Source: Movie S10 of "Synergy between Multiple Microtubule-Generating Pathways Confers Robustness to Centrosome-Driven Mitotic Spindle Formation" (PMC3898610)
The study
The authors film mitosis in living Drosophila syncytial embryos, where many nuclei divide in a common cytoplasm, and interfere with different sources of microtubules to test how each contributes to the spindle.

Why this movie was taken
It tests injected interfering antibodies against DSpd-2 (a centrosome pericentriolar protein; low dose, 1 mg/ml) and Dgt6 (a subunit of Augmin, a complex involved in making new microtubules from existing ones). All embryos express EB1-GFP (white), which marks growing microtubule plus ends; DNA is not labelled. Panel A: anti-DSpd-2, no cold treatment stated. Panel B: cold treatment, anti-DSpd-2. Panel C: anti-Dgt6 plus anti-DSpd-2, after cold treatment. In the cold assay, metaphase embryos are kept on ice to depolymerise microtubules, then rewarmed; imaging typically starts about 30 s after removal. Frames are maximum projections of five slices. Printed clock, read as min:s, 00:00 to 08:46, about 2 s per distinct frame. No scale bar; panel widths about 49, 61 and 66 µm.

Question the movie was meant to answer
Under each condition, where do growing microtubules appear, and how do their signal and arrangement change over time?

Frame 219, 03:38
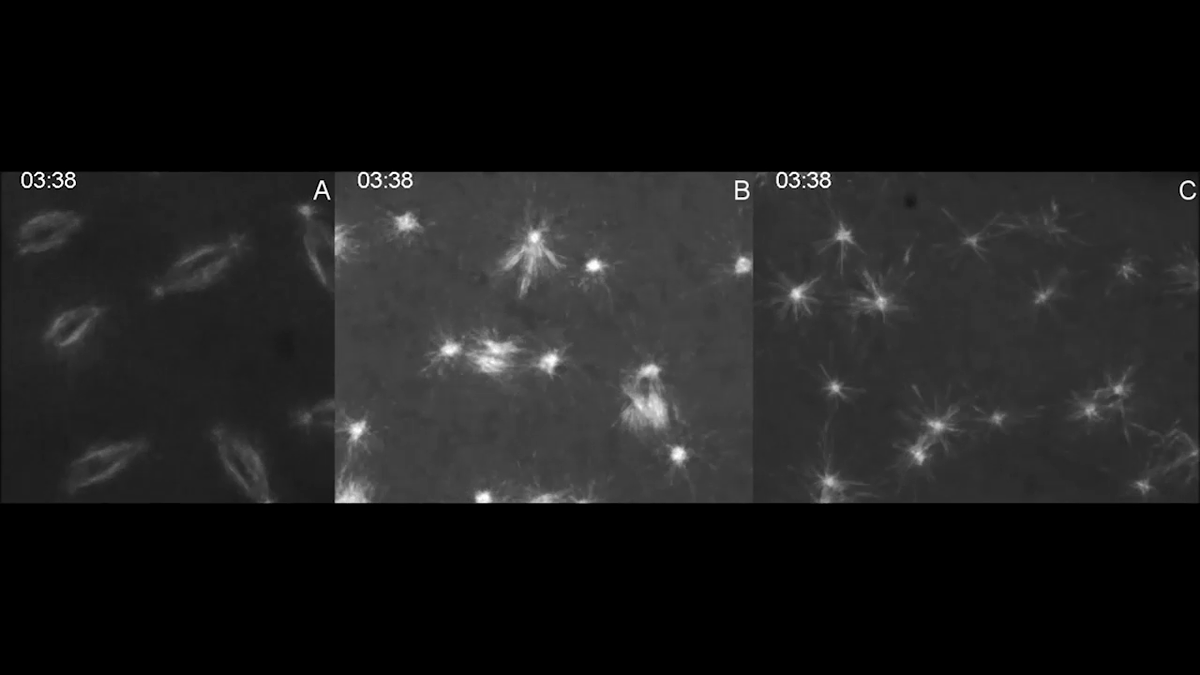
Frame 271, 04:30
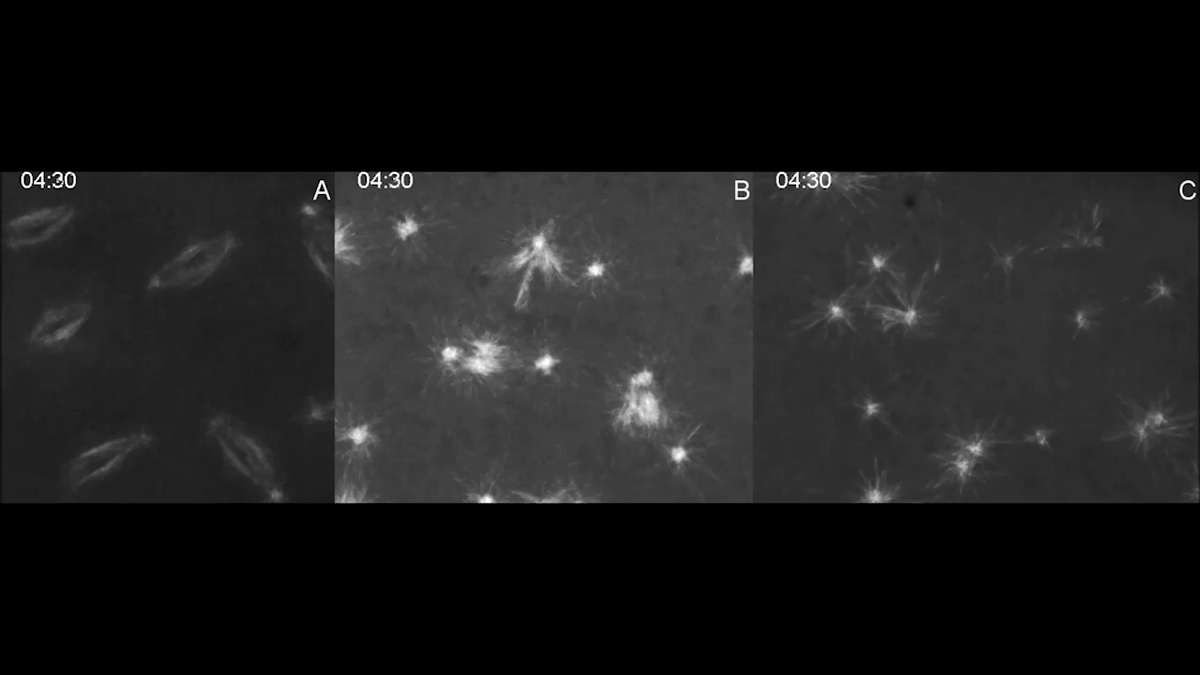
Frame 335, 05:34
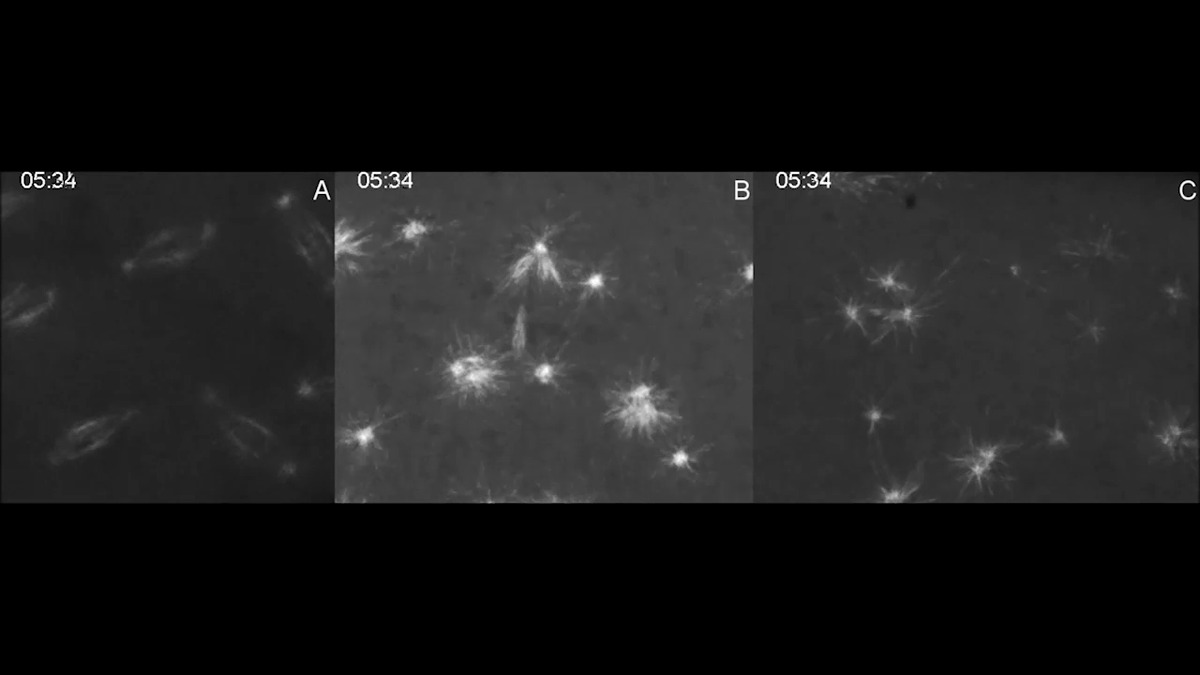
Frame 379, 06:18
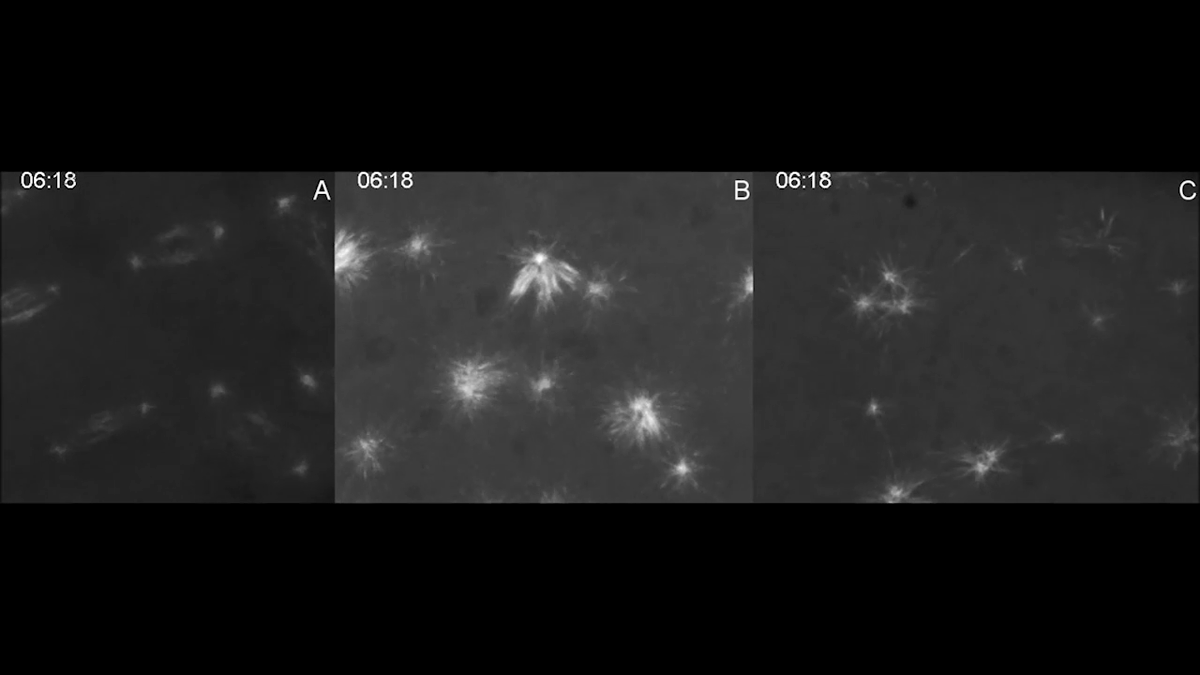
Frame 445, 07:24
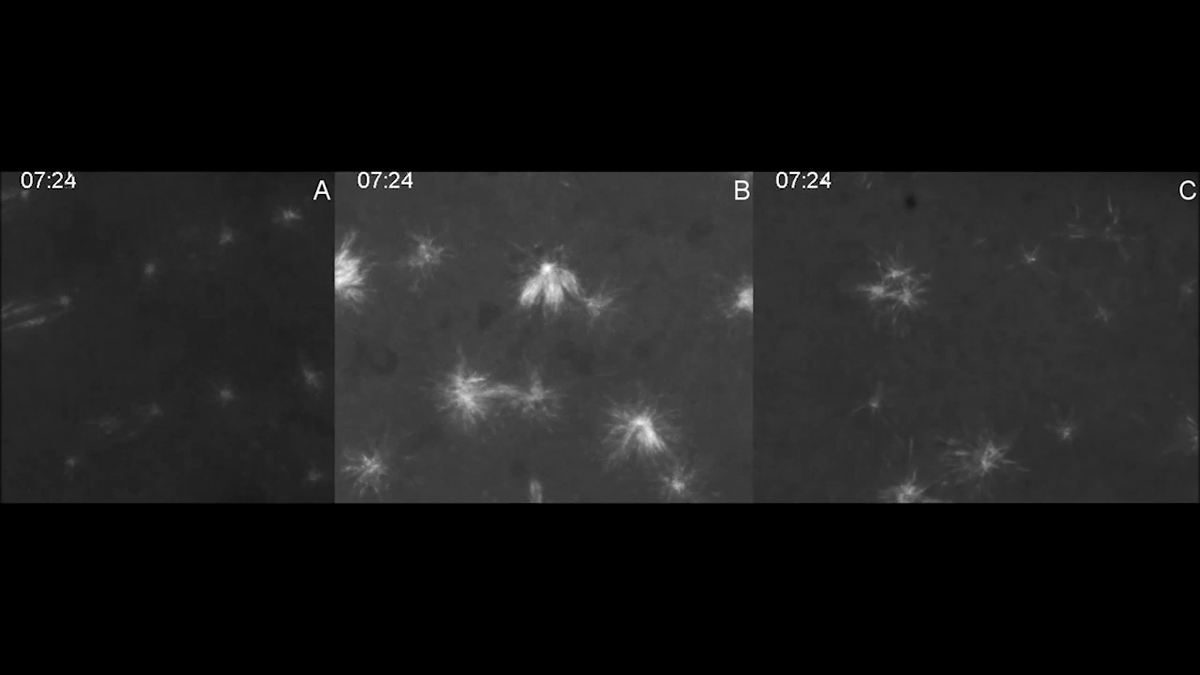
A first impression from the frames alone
A pole-less bundle keeps its tapered shape and travels splayed end first toward another spindle. Seen: one prong detaches from the uppermost fan at about 04:50-05:10 and moves away as a single unit of about 7 µm. Its tail, toward the old pole, stays narrow, its front stays splayed, and no core is visible. Its tip advances at about 5 µm/min (earlier measurement), and from about 05:40 fine fibres join the front to the central pair's right aster. Inference: the tapered tail suggests minus ends held together without a centrosome. The splayed front suggests plus ends, perhaps carrying chromatin that is pulled toward a foreign pole with its old kinetochore fibre in tow. Treadmilling with new growth ahead would also keep the length roughly constant. A chromosome handed from one spindle to another in shared cytoplasm would be unusual.

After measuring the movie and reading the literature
Microtubule bundle leaves its pole, growing end first
In one cold-shocked fly embryo with weakened centrosomes, one microtubule bundle visibly separated from a one-sided spindle and moved away with its growing ends in front, but no label shows whether it carried a chromosome and it was lost from focus before reaching another spindle.

What is missing comes first. DNA is unlabelled, nothing marks the lattice and depth is projected, so the chromosome, sliding and complete detachment cannot be tested. Two checks went against a handover: the bundle does not turn toward the right pole, and 0 of 5 other movies show a detachment at sampled frames, though none has this treatment.

What is seen is one event: 1 bundle of 3 well-seen half-spindles in one embryo. After cold and partial loss of DSpd-2, panel B forms fans of fibres on one pole. One prong of the uppermost fan outgrows the rest and separates between about 04:50 and 05:25. The signal between fan and bundle falls to background while the bundle stays bright. Its tip moves at 6.2 µm/min while nearby poles drift at 0.7-1.2. The front is about 1.5 times wider than the rear. Length holds near 7 µm to 05:34, then is nearer 6.

The first reader asked for EB1 direction inside the bundle, and the movie partly answers. EB1 features move toward the splayed front at 0.20 µm/s; in the front half they still advance at 0.105 µm/s once the bundle's motion is removed. The attached prong gives the same outward sign. Plus ends therefore lead, at least in the front half. The rear half is unresolved, asters could not calibrate speed, and one fan prong gave no clear direction. Signal is roughly kept for 40 s, but that is too short to prove new growing ends arise locally.

The bundle never arrives. It vanishes in one 2-s step at 05:56-05:58 with panel-wide changes that fit refocusing. Fibres toward the right aster do not exceed its other rays. A link invisible to EB1 or outside the slab remains possible, and growth ahead with loss behind could replace sliding.

In the same panel a second pole-less bundle enters at the lower edge, origin unseen, and two other prongs elongate without separating.

The source paper does not report it: Fig 7 and Fig S2, which show this treatment, cover early regrowth. The nearest paper I opened cuts fibres in monopolar cells and sees them return to the pole; spontaneous departure, plus ends in front, is what remains new. I judge it real but single, a new case of a known kind, with cause and cargo untested.

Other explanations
1. Growth ahead with loss behind, lattice not sliding, about 40% (compatible with chromatin or none). FOR: lab-frame EB1 0.20 µm/s is near the paper's cycling comet speed 0.258. AGAINST: needs matched gain and loss; not excluded.
2. Link to the old pole persists, dark to EB1 or outside the five-slice slab, about 25%. FOR: EB1 marks growing ends only; a refocus removes the bundle in 2 s, so it lies near the slab edge, and the same refocus reveals new fan prongs reaching toward the gap (gap maximum 146 at f357). AGAINST: the gap opens gradually over about 50 s before any focus shift; the first refocus shows no link (f349-355 maximum 92-98 vs 93-120 in the reference patch).
3. Dynein hauling minus ends to the foreign pole, about 5%. AGAINST: EB1 polarity puts minus ends at the rear.
4. Drift or flow, under 5%. Poles move the same way at 0.7-1.2 vs 6.2 µm/min.
5. Splice, bleaching or display, under 3% for the motion: continuous over f271-345.

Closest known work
Nearest: PMC6635507 (opened, passages): laser-severed k-fibres in monopolar LLC-PK1 cells re-anchor to neighbouring MTs and return to the pole. Same: pole-less fibre in a monopolar array. Left as new: spontaneous separation and movement away, plus ends in front.
PMC9323100 (opened, passages): S2 cells regrow kinetochore-driven bundles and umbrella-like arrays, minus ends pushed away from kinetochores. Differs: no departing bundle in the passages read.
PMC317275 (opened, passages): cites Church et al. 1986 (not opened), single bivalents moved by needle in Drosophila spermatocytes form anastral minispindles. Differs: experimenter moved them.
PMC3898610 (opened): source.
PMC10348741 (abstract in search only): k-fibres keep mean length without poles; no departure described.

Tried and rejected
Aster comets as speed calibration: failed. Right fan prong: no consistent direction. Rear-half direction: unresolved. Specific link to the right aster: not above other rays. Local renewal of growing ends from constant signal: dropped, because crossing time exceeds the window measured. Strictly constant length: dropped, it falls to about 6 µm after f335. Late bridge in the central pair (f405-527) as the captured bundle: rejected, identity lost at the refocus. Tail positions before f307 are limited by the search window.

